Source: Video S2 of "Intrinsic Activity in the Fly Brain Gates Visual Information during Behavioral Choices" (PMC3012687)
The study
The authors tether wild-type (Canton-S) Drosophila melanogaster females, 3-4 days old, to a torque meter in a flight simulator, show moving patterns to the left and right eyes, and record yaw torque together with spikes and local field potentials from the left and right optic lobes.

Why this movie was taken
It documents a method, the manual placing of the miniature electrodes under a stereomicroscope. A small copper-wire harness glued between head and thorax is held by a small clamp on the torque meter. The electrodes are sharpened tungsten rods, 20 µm thick and 1.5 mm long, each with a thin soft insulated copper wire; the standard set is left, right and reference, glued to the clamp, with an intended depth of about 100-150 µm. Single colour camera view, no fluorescent marker. Frame interval, scale and playback speed are not stated. The caption calls the animal a tethered flying fly; whether it flies during the clip is not stated.

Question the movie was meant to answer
How are the electrodes handled and positioned on the fly's head, and what do the fly and the electrodes do during handling?

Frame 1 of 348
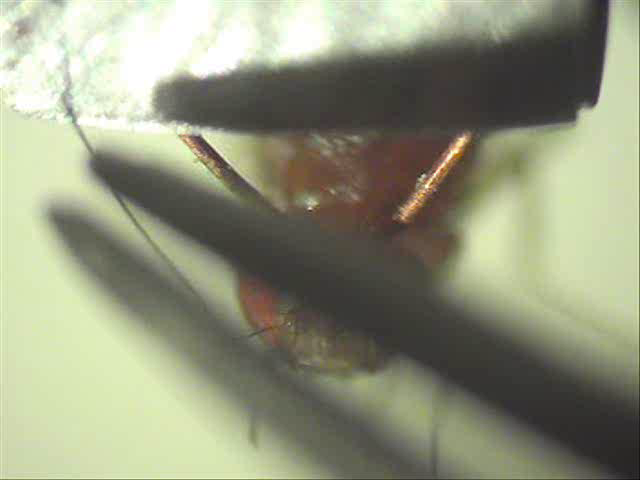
The fly's visual system is about to be tapped while the animal stays alive and able to move. Each compound eye sends photoreceptor signals to the optic lobe beneath it, whose layered neuropils extract motion. Known pathways then carry that information through the central brain and descending neurons to the thoracic motor circuits that set wing strokes and so yaw torque. A tungsten tip lodged about 100-150 µm deep should pick up nearby spikes and the summed local field potential, and left and right electrodes allow the two lobes to be compared when the eyes see competing patterns.

Here the fly hangs from its harness: the two copper arms converge from the clamp toward the junction of head and thorax, limiting head movement that would otherwise shift or tear out an electrode. One pigmented eye and the bristled front of the head show beyond the forceps, which hide most of the head. A fine wire, probably an electrode's soft lead, runs from the clamp past the forceps tips toward the head, but its end is hidden, so insertion cannot be judged. Faint thin outlines beside and below the body are probably legs; a single frame cannot tell whether they are moving or whether the fly is flying.

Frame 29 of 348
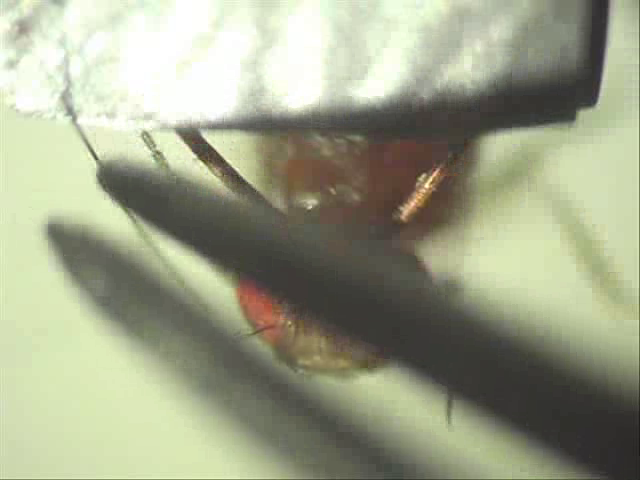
The fly is awake enough to drive its legs while its head is held. The opening frames repeat one image, so their stillness says nothing about rest. As soon as the picture changes, the limb beside the thorax is already in a new posture; it then swings outward, blurs and ends with its outer segments angled away from the body. A short, segmented tip, probably a tarsus from the other side, also comes into view beside the harness arm above the exposed eye. Of the two thin lines below the head, one vanishes, as a moving leg would; the other shifts, then hangs straight in one place, so it could be a leg tip or a loose electrode.

Motor neurons in the thoracic ganglia must be driving these leg muscles. The trigger is unclear: touch or vibration reaching leg and head mechanosensors is plausible, but so is spontaneous struggling. In flight, flies usually hold their legs tucked, so a swinging, extended leg argues against steady flight here, though the wings cannot be judged.

The eye and thorax barely shift as the legs move, so the harness is isolating the head from the limbs, as a fine electrode tip would need. The forceps remain beside the fine lead, whose end is still hidden, so insertion is not shown.

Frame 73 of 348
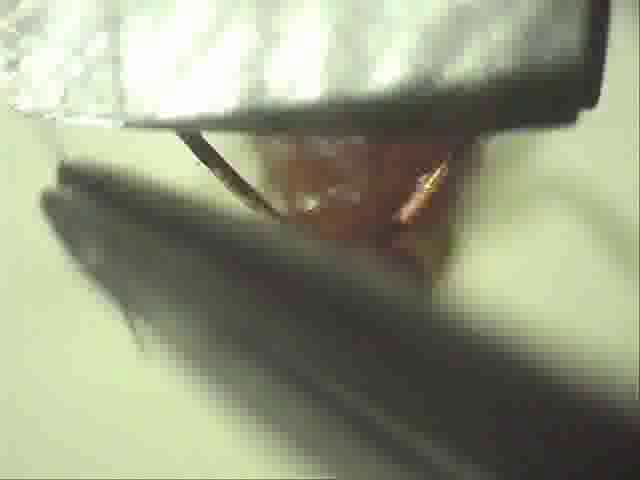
The fly keeps working its legs while the forceps close beside its head. One or both forelegs sweep in front of the face: a leg tip thickens into view, crosses the gap between the forceps arms, then withdraws and reappears below the head. The limb beside the thorax repeatedly changes posture. These repeated movements look more like reaching, struggling or grooming than steady flight. In Drosophila, deflected head bristles can recruit foreleg grooming through mechanosensory neurons and thoracic motor circuits. Such a reflex is possible here, but no touch to the head is visible, so spontaneous struggling remains open.

The thorax and harness junction stay nearly still throughout. By the end, the forceps tips have come together where the lead passed, and a thin dark end projects from their outer side, away from the head. The electrode or its lead has probably been gripped and is not yet in the brain. The forceps now cover the eye and face, so head movement cannot be judged.

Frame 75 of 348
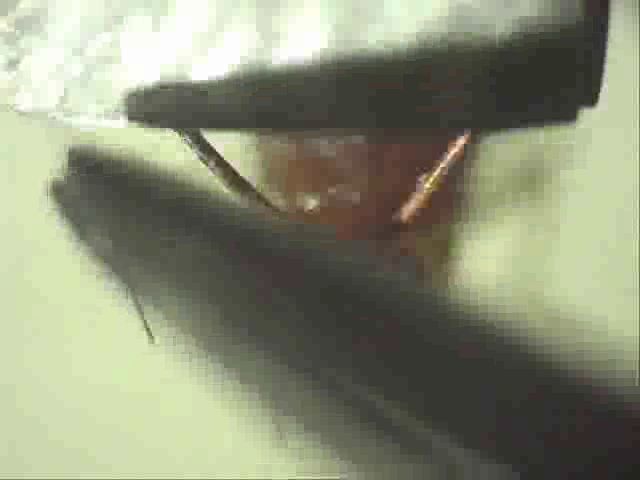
The fly quickly pulls the limb beside its thorax back in, so its leg motor system is still active while the electrode is handled. The limb's extended, arching outline disappears within one frame and is replaced by a blurred, denser shape closer to the body, which then barely moves. Probably the leg flexed at its joints, as thoracic motor neurons switched drive from extensor to flexor muscles, although a swing out of focus could look similar. The pause after the pull is too short to tell a single withdrawal from one phase of the repeated struggling or grooming seen before.

The thorax and the harness arms hold their positions throughout, so the limb's force still does not visibly shift the body. The thin dark end shifts together with the forceps, away from the head, which strengthens the reading that the electrode or its lead is gripped. Nothing shows it touching the cuticle, so the leg movement cannot be tied to insertion.

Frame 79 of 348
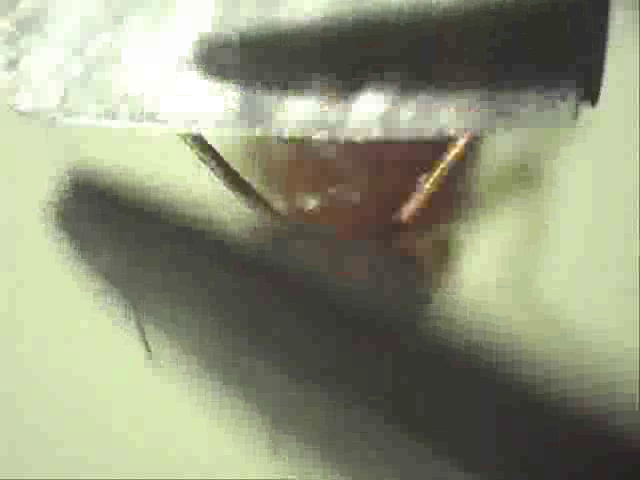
The fly is briefly quiet: the limb beside its thorax stays folded close as a blurred, dense shape, with no new sweep like those seen before. The leg motor circuits have probably paused or are holding a flexed posture, but a few frames cannot separate a pause between bouts from settling, and legs hidden by the forceps could still be moving.

The thorax and both copper arms keep their positions while the forceps shift slightly toward the front of the head and then nearly stop. The tool is therefore not visibly pulling on the body through the harness. The thin dark end travels with the forceps, still pointing away from the head, which fits a gripped electrode or lead being repositioned. The small withdrawal uncovers more of the area around the harness junction, but the eye and face stay hidden. Neither contact with the cuticle nor a reaction to it can be shown.

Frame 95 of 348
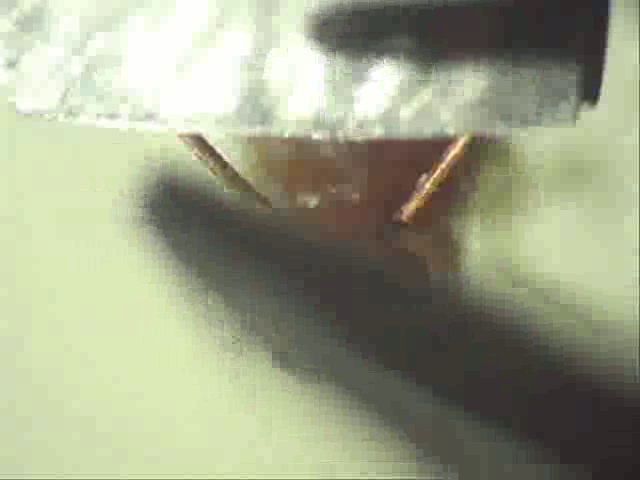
The fly ends its brief pause and drives its legs again, so the quiet spell was probably a gap between bouts rather than settling. The limb beside the thorax stays folded at first, then changes posture over the last several frames, its outline looping outward before blurring again near the body. A thin, pale limb also curves out past the forceps for a moment and is gone soon after. It is probably a foreleg tarsus reaching round the tool. Thoracic motor circuits are likely switching between flexion and extension, either spontaneously or in response to touch or vibration.

The thorax and harness junction hold still as the forceps tips slide back toward the head. The thin dark end fades, but as the forceps go out of focus too, and a faint trace of it keeps the same place relative to their tips as they move. That supports a gripped electrode being carried toward the head and argues against a leg, which would move on its own. The forceps still hide the eye and face, so neither insertion nor any reaction to it can be judged.

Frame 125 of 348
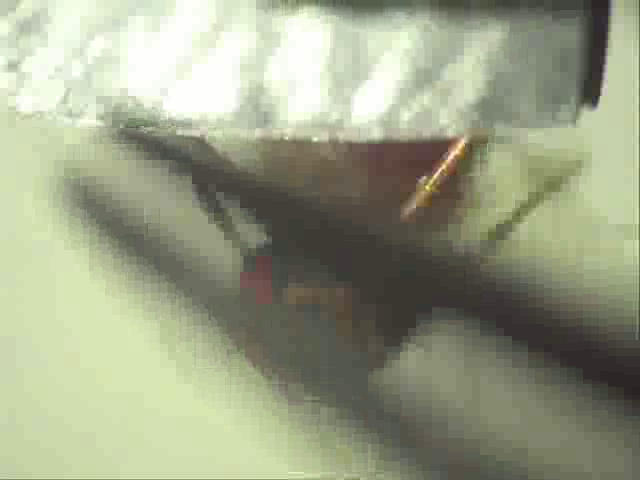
The fly keeps alternating its limb posture beside the thorax while its head stays still under the tool. The limb is blurred and bunched near the body, extends into a straight outline, blurs close again, and is extended once more at the end. This recurrence favours ongoing struggling or grooming, probably with thoracic motor neurons alternating flexor and extensor drive. Another leg tip shows briefly below the head.

As the forceps shift, the edge of the face emerges with a fine bristle or arista and holds its place through several leg movements, so the harness is stabilising the head as well as the thorax. When the forceps arms then spread, part of the eye and face reappears, with a thin dark line reaching the eye's upper margin. It could be an electrode, its lead or a leg segment drawn up beside the head; its end and any cuticle entry are unresolved. The limb was extended before the opening too, so its posture is not evidence of a reaction to insertion.

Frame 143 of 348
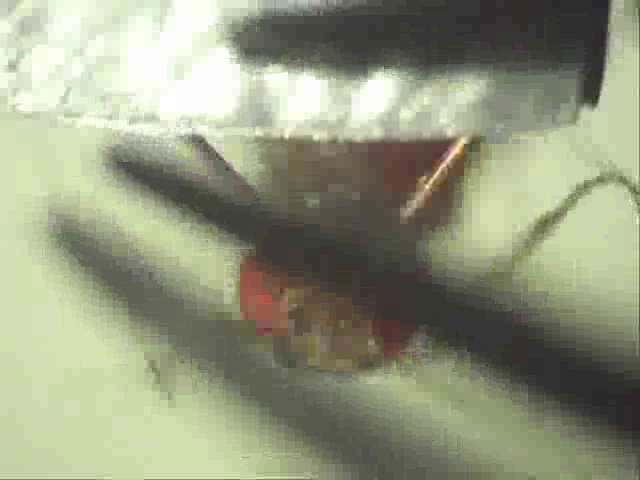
The fly throws its legs forward and out around its head, then pulls some of them back, so motor drive now clearly reaches legs on both sides of the body. The limb beside the thorax loses its straight outline and blurs close in, while leg tips extend below the head on either side of it; the tip on that limb's side then withdraws as an arched limb reappears beside the thorax. That could be one leg swinging back or two alternating. With the tips spread away from the face, the pattern looks more like struggling or searching for a foothold than grooming.

The forceps arms slide off the head, exposing the face between both eyes. The head barely shifts through these sweeps, so the harness still shields it. The line at the eye's margin turns into a pale, jointed limb that swings outward, so it was a leg. A different thin, straight line, faint between the opened forceps arms and sharper beyond the lower one, is probably the electrode hanging again on its lead after release. Its end lies in open space beside the exposed eye, so no electrode is seated there.

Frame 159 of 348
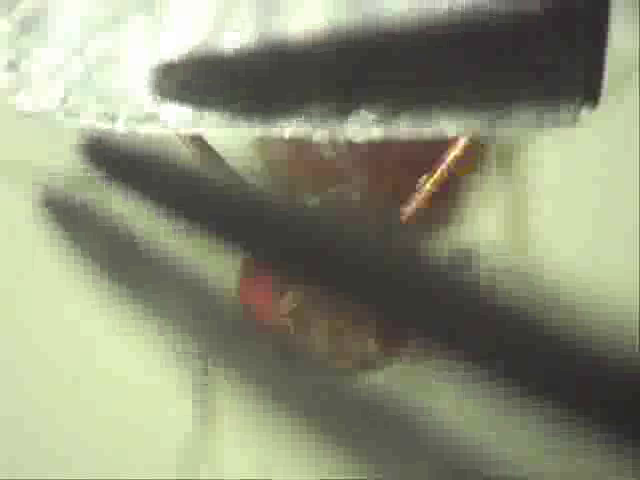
The fly keeps its legs cycling through different postures, so thoracic motor drive continues with little sign of settling. The limb beside the thorax loses its arch and blurs near the body, shows briefly as a straight segment angled outward, fades, reappears crooked and ends as a faint blur. Below the head another leg swings into view and changes angle. These postures show no obvious shared rhythm, and no leg is seen rubbing the face, which again fits struggling or searching for a foothold better than grooming. They also do not resemble the tucked legs usual in flight.

The face, visible eye and thorax hold their places throughout, so leg effort still does not visibly move the head. The forceps arms draw together and cover more of the eye; the dark shape sweeping over the clamp with them is probably their shadow, since it stops at the clamp's edges, so only one tool is at work. A faint thin line still crosses the gap between the arms, as a hanging electrode or its lead would. Leg movement began well before the arms drew together, so it cannot be read as a response to that. No electrode entering the head is visible.

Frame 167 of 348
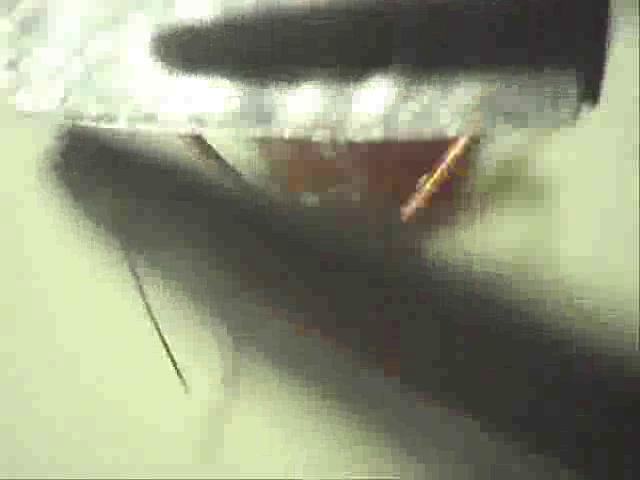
The fly keeps striking out with its legs as a recording electrode comes into sharp view beside its head. The limb beside the thorax points straight outward, blurs near the body, extends sideways below the clamp and pulls back in, while a more arched limb shows briefly lower down. Below the head, another leg swings toward the rod's free end, then fades and shifts away. Thoracic motor circuits are therefore still driving several legs, perhaps in struggling or searching for a foothold.

As the forceps close, a straight, tapering rod emerges from them, about 0.7 head widths of it showing and far thinner than the leg crossing beside it. It is probably the sharpened tungsten tip, picked up again with much more of its length free than at the earlier grip. Its point is in open space, so it is not yet in the optic lobe. The leg's approach does not visibly deflect it, so contact is unproven; a leg reaching a seated electrode could dislodge it. The harness and thorax stay still, but the forceps hide the face and nearly all of the eye, so head movement cannot be judged.

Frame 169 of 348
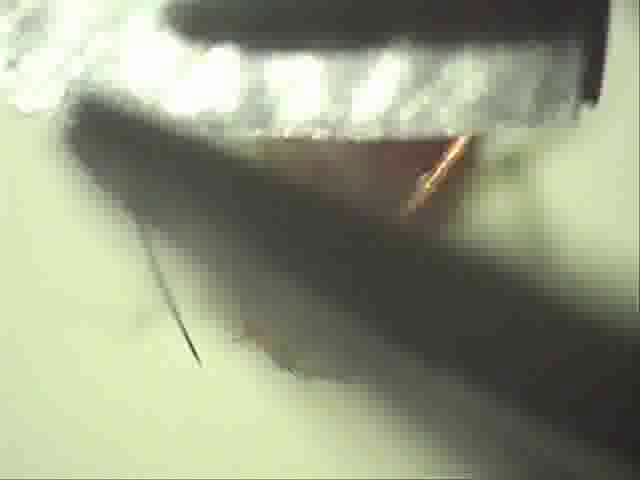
The fly keeps its legs in play as the electrode is carried closer to its head. The leg below the head fades and is gone within two frames, while the limb beside the thorax passes from a blurred outline to a faint sideways extension and back to a diffuse shape near the body. This is probably continued switching between flexion and extension, although withdrawal behind the forceps or out of focus could also hide the lower leg.

The tapering rod travels in step with the forceps and keeps nearly the same angle, which strengthens the reading that it is a gripped tungsten electrode rather than a leg. Its point is still in open space, beside a part of the face, probably its lower front, that the shifting forceps have just uncovered. Neither optic lobe is therefore being entered by this tip yet, and the leg movements cannot be a response to its insertion. The visible harness arm and thorax hold still.

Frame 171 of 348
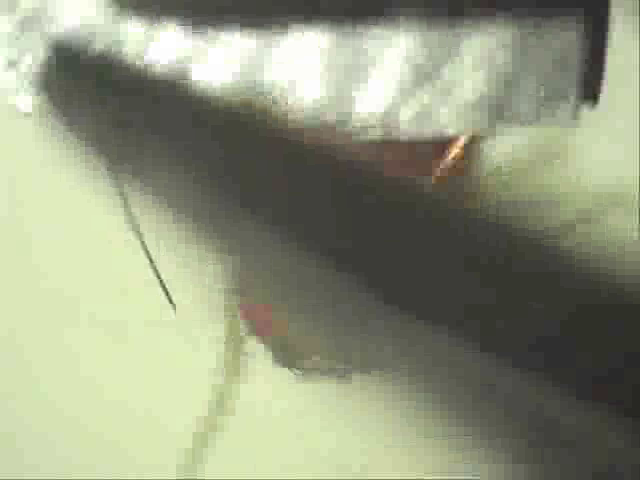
The fly swings a leg, probably a foreleg, back out in front of its head, so the leg that had just vanished below the head was probably withdrawn or hidden rather than at rest. A limb appears within one frame, sharply bent beside the edge of the head, then straightens and slants away from the face in the next. Thoracic motor neurons are probably driving extension at a leg joint. The bend could equally be a tarsus hooking toward the face, as in grooming, but one such pose with no repeated rubbing cannot separate grooming from struggling.

The electrode keeps its angle and moves with the forceps up toward the clamp, and its point now lies slightly farther from the head. The leg does not visibly deflect it. As the forceps lift, a patch of pigmented eye shows at the head's edge, so the area uncovered earlier includes eye as well as face. The tip remains in open space, so neither optic lobe has been entered by it.

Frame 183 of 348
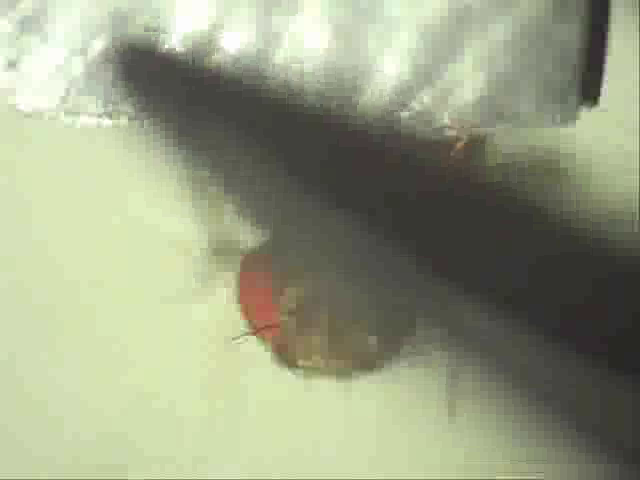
The fly now cycles a leg, probably a foreleg, in and out beside its eye as the electrode is brought close. The limb folds away, reaches out with a bend, disappears, extends straight, arches outward and is finally pulled in, leaving a blurred dark shape at the eye's upper margin. This repetition suggests thoracic circuits alternating flexion and extension more regularly than the earlier mixed postures implied, though the few cycles seen are too coarsely sampled to establish a rhythm. No rubbing of the eye or face is resolved, so struggling still fits at least as well as grooming.

During one reach the leg's bend overlaps the electrode's point, without visibly deflecting it; they may lie at different depths. The electrode then shifts toward the upper eye margin and blurs, probably leaving the plane of focus, until its tip can no longer be followed. Its disappearance therefore cannot be read as entry into the optic lobe. The eye and face, increasingly uncovered, keep their position, so the harness still holds the head steady against the leg's strokes.

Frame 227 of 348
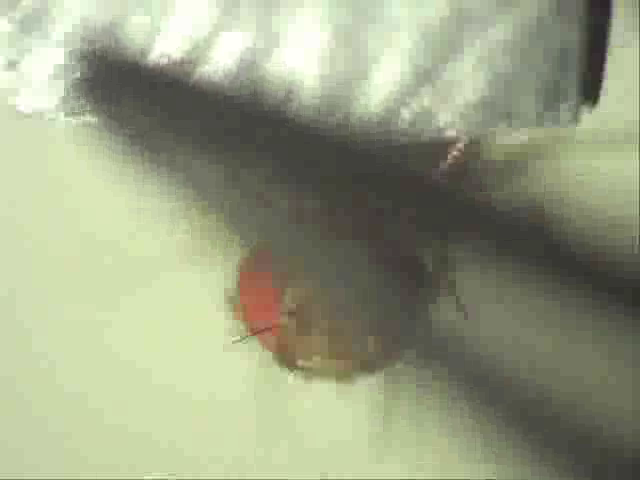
The fly throws legs out on both sides of its head, then draws them in or sweeps them beneath it. The leg beside the exposed eye reaches far sideways, its outer segments straightening; another stretches below the head on the opposite side. Both outlines then give way to blurred curves near and below the head. Thoracic circuits are probably driving extensors and then flexors on both sides. These wide reaches, with no face rubbing, favour struggling or searching for a foothold over grooming, although the final fading may be motion or defocus rather than rest.

On the far side, a thin, straight dark rod hangs below the forceps in the place where a similar line hung at the start. It is as thin as the rod carried earlier, about a third of a leg's width. It stays put while the foreleg of that side hooks past it, is lost to view as the leg sweeps through, and returns to the same place. That behaviour suits a second electrode hanging loose on its lead, not a limb of this struggling fly. At the exposed eye, a faint line along the closed forceps reaches the upper margin, probably the first electrode being set there, though entry is unresolved. The exposed eye and face stay put, so nothing shows the head flinching.

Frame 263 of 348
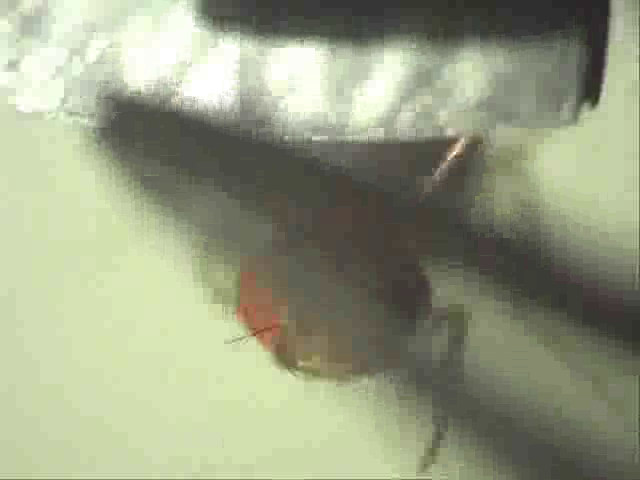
The fly is still driving its legs, with most of the visible effort now on the side of the head beneath the forceps. A leg there reaches straight out past the covered eye, arches, shortens to a stub, bends downward, shortens again and finally hooks beside the head with its tip hanging well below. Thoracic circuits are probably alternating flexion and extension at several joints. Leg tips come and go beneath the head, and a limb briefly touches the outline of the exposed eye. No repeated rubbing follows, so struggling or searching for a foothold remains likelier than grooming.

A thin, slightly tilted rod also appears below the face again and again, nearer the midline than the loose rod hung before. In some frames it lies beside a thicker leg tip that crosses it at another angle, so the two can be told apart. It is probably the same loose electrode, pushed or carried inward by a leg, although a foreshortened tarsus cannot be excluded in every frame. The forceps hold nearly still, then shift away from the clamp, and the fine bristle or arista barely moves. The head shows no flinch, and no electrode entry is visible.

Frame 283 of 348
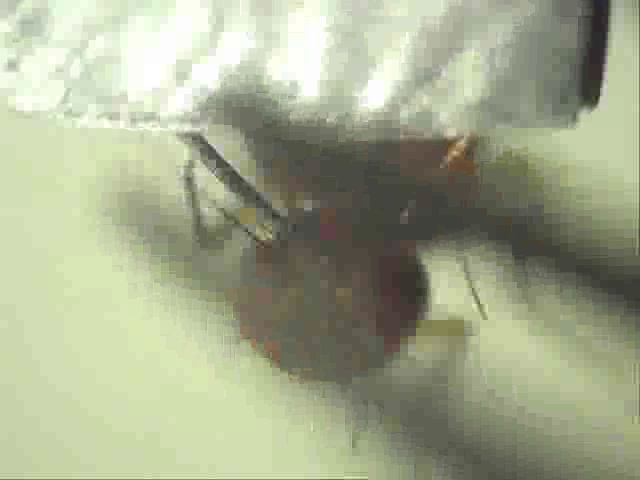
The fly keeps flexing and extending its legs on the side under the forceps: the hooked limb shortens to a stub while a tip hangs below the head, then reaches out with a sharp downward bend and retracts to a stub again. Thoracic circuits are probably still alternating flexor and extensor drive, and no rubbing of the face appears.

The forceps hold nearly still, then spread quickly at the end. This uncovers a crooked limb with a sharp bend beside the thorax, so legs on that side were probably active behind the tool too. A stout straight bar beside it joins the clamp to the back of the head; it is probably the second harness arm. A thinner line slants to the eye's upper margin, and could be a leg segment or an electrode near the optic lobe; entry through the cuticle is unresolved.

The head holds its place as the forceps open, so release, if that is what happened, did not visibly jolt it. The opened arm now veils the face, so small head movements could be missed.

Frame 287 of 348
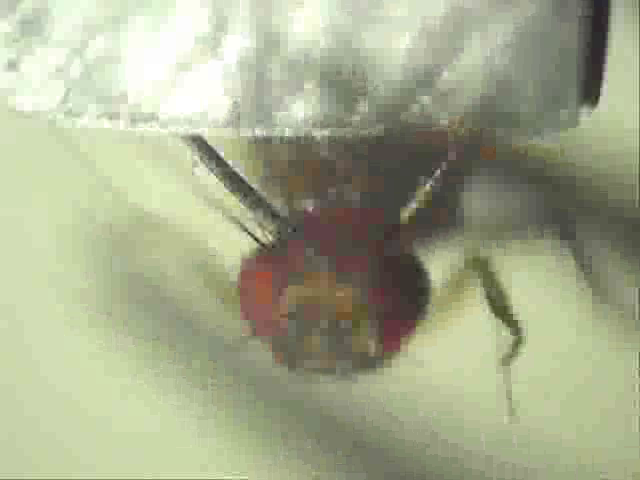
The fly unfolds a leg, probably a foreleg, from beneath its head. It is first a stub beside the far eye, tucks against the lower eye margin, curls outward and then opens wide, its outer segments hanging below a sharp bend. The joints opening in sequence suggest thoracic motor neurons driving extension, and the leg ends farther from the face, so reaching or struggling still fits better than grooming. The crooked limb on the other side of the thorax vanishes at once, probably pulled away or hidden.

The forceps' veil clears, exposing the face and both eyes, and the head holds its place, so the harness still absorbs the leg's effort. The thinner line at the near eye's upper margin keeps its angle after that limb has gone and without forceps gripping it. That makes the leg-segment reading in the last note unlikely and favours an electrode left beside the optic lobe, though its entry through the cuticle is unresolved. A separate thin line drifts away from the head on the far side, either a lead or another leg tip.

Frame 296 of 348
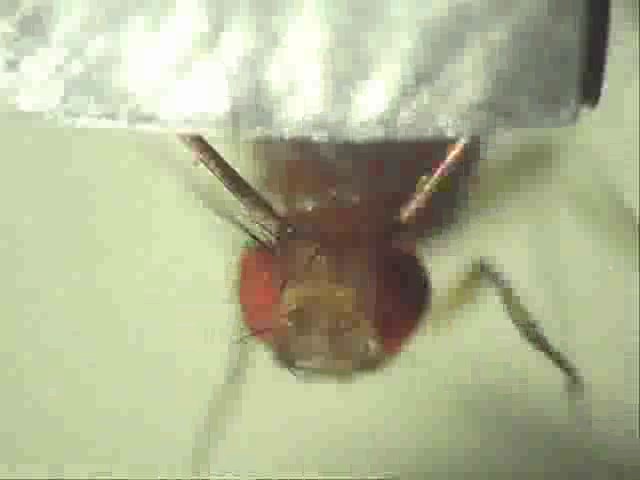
With the tool withdrawing and the head exposed, the fly spreads its legs to both sides in a slower, more sustained way than the earlier sweeps. The foreleg beside the far eye stays sharply bent with its thin tip hanging down, gradually opens, then quickly straightens its outer segments away from the face. Tibial and tarsal muscles are probably driving this extension. A second, paler leg comes into view beneath the near eye and hangs there, drifting slightly inward. No leg rubs the face, and dangling, extended legs remain unlike a flight posture. The calmer movement might reflect less mechanical disturbance, but the interval is too short to tell.

The thin line on the far side, left open earlier as a lead or leg tip, joins an arched limb from the thorax, so it was most likely a leg tip. The line at the near eye's upper margin stays fixed while the legs move, which further supports a placed electrode, although its depth and passage through the cuticle cannot be seen. The head remains steady between the copper arms.

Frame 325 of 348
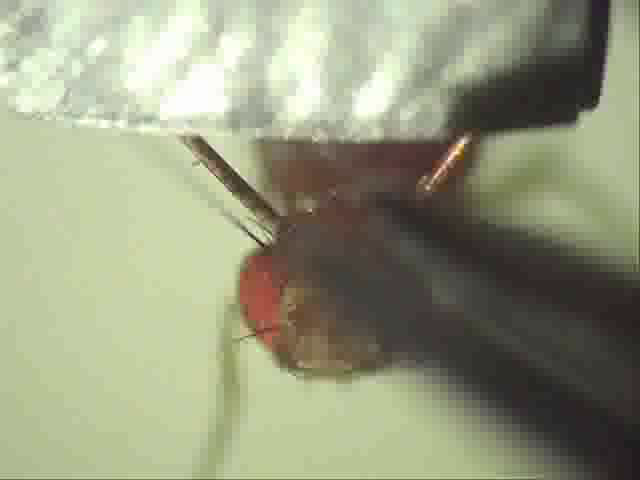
The fly gives up its sustained leg spread before the forceps reach its head, so this posture change is unlikely to be a response to contact. The foreleg folds against the far eye, stretches down beneath the head, shortens to a stub and unfolds again, this time upward. Thoracic circuits are probably switching between flexion and extension once more, which makes the calmer spell in the last note a short pause. The leg comes close enough to push at the tool, but no contact is resolved. A paler leg under the near eye also comes and goes.

A thin rod hangs beside the far eye again, in the place where the loose rod hung before. The foreleg lifts away from it, so it is not that leg's tip and is probably the second electrode, hanging free on its lead. The forceps arms pass on either side of it and then close in over the far eye and face, which suggests that the operator has turned to this electrode, but the tool hides any grip or entry. The head does not flinch. The line at the near eye's upper margin stays fixed and continues faintly almost to the clamp, about three-quarters of a head width in all. That is long for a head bristle, and the uncovered margin of the far eye shows no matching line, so a placed electrode is likely, with its entry still unseen.

